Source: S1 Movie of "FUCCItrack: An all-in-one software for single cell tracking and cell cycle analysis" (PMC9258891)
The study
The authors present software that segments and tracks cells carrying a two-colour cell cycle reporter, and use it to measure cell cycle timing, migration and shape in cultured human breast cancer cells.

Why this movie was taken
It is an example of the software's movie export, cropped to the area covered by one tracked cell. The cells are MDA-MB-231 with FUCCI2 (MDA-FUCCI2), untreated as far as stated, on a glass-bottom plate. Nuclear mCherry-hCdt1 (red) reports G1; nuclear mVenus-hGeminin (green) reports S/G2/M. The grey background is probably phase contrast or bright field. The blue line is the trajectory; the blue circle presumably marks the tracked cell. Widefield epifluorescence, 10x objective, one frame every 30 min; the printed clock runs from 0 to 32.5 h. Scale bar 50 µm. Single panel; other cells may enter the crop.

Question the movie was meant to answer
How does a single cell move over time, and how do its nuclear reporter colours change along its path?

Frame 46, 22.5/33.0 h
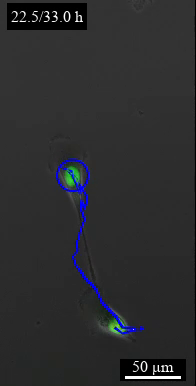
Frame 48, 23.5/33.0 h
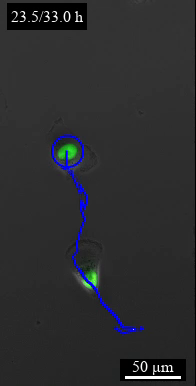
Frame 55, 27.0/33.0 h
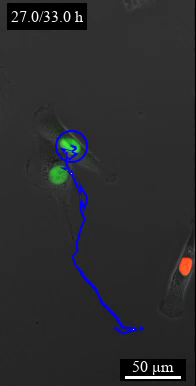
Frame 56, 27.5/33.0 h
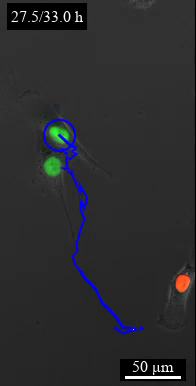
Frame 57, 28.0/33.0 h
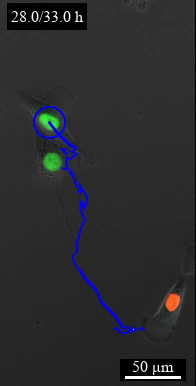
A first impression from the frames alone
Two later cells in turn retrace the tracked cell's path, including its corner. Seen: the neighbour enters at the tracked cell's start area and follows its diagonal run and bend (about 22-27 h). From 29 h the third cell, arriving from another direction, reaches the same start area, turns sharply and follows the same diagonal. By 32.5 h its nucleus is close to the bend, although the substrate on both sides is free. Established: in other systems, migrating cells leave matrix footprints or membrane tracks that guide followers. Inference: the tracked cell, reinforced by the neighbour, may have left a long-lasting adhesive trail. The third cell could be reading the neighbour's roughly 8 h old trail rather than the original one, which is about a day old. Two followers, a narrow crop and possible substrate features leave chance open.

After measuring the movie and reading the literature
Two later cells retrace an earlier cell's route
In one film of breast cancer cells on glass, both later cells that entered fully moved along an earlier cell's route: the first meets that cell's still-attached tail, while the second turns onto a stretch where no cell part is visible, which might be a left-behind trail but was not tested.

The path overlap is real in this one movie; its cause is untested. No trail was stained or removed, the full field was not available, and the one other movie that could be tested, crowded S5, showed no clear retracing: 53% of 159 steps landed on older paths against 48% for rotated steps.

Two of two cells that entered the crop far enough to follow moved along the tracked cell's earlier route. I segmented every nucleus and the field is stable. The neighbour stays on average 6.3 um from the path along the diagonal and second leg, about 10 um off at the bend. The third cell comes in on another heading, turns at the old start point, and keeps 5.6 um from the path along the diagonal; the movie ends near the bend. Rotated or random-walk tracks do as well in 0.6-3.6% of trials, for an example chosen after looking.

The two followers differ. When the neighbour arrived, the route was not empty: the tracked cell's thin tail still lay along it. The neighbour's leading edge met the tail, which retracted by 23.5 h. Its steps fit the direction of the cell ahead slightly better than the path itself (16.5 against 22.4 deg). Following a living tail, or the cell ahead, is enough; no old trail is needed.

The third cell is the better candidate for a residue. No cell part is visible on the lower diagonal when it turns there, and its steps fit the path (9.5 deg) better than the direction of either cell ahead (23 and 37 deg); walks aimed at the neighbour do as well in at most 1.4%. But this is one cell. An unseen adhesive pattern, chance, or fibres too thin for a 10x lens remain possible, and an 8 h trail cannot be told from a day-old one.

The paper calls the tracks random migration. Its Fig 4A plots three tracks that match these cells by eye, the third apparently continuing along the second leg; another track leaves at the bend, and many tracks elsewhere do not overlap. Figs 2 and 5 add nothing on this.

The nearest paper opened, PMC10431708, shows MDA-MB-231 following fibroblast tracks on glass. What would be new is a trail from the cancer cells themselves. The deciding test is the public full dataset: overlap against time-shifted tracks, sisters removed, tails and empty paths scored apart.

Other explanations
(a) Chance plus persistence, picked after the fact: nulls 0.6-3.6% per follower; S5 shows no general excess. About 25%.
(b) Pre-existing substrate cue, including trails from the 24 h of adhesion before imaging: nothing visible along the route in frames 1-5, but invisible patterns cannot be excluded. About 15%. It would explain all three cells.
(c) Attraction to cells ahead or unresolved tethers: a good fit for the first follower, poor for the second. About 10% for the second.
(d) Drift, tracking error or overlay: excluded.
(e) The tracked cell's 24 h trail versus the neighbour's 8 h trail: cannot be separated, 5.6 against 6.7 um.
Percentages for a-c refer to the second follower and are judgements.

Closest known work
Nearest: PMC10431708 (opened): MDA-MB-231 adhere to and follow membrane tracks laid by fibroblasts on glass, stable for days. Same follower line and substrate type; there the trail is seen and made by another cell type. Left as new: possible following of a trail laid by MDA-MB-231 themselves, in 1 of 2 followers, untested.
PMC9091308 (opened): MCF10CA breast cancer cells follow hyaluronan- and vesicle-rich trails of their own kind; different line, trails imaged.
PMC7190671 (opened): HT1080 follow exosome trails in 2D; labelled trails.
PMC8257581 (opened): footprints steer MDCK, Caco2 and RPE1 cells.
PMC3367809 (abstract only): contact-based follow-the-leader chains in neural crest; closest to tail following.

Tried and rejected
Phase footprint before and after passage: uninformative, the blue line contaminates the profile. Follower speed (41 and 29 against 11 um/h): not used, since the third cell's value includes its off-path leg. S5 step test: no clear excess at 5, 8 or 12 um (33/30, 53/48, 68/64%), reported as against a general effect. Simple aiming at cells ahead: rejected for the third cell, not for the neighbour.

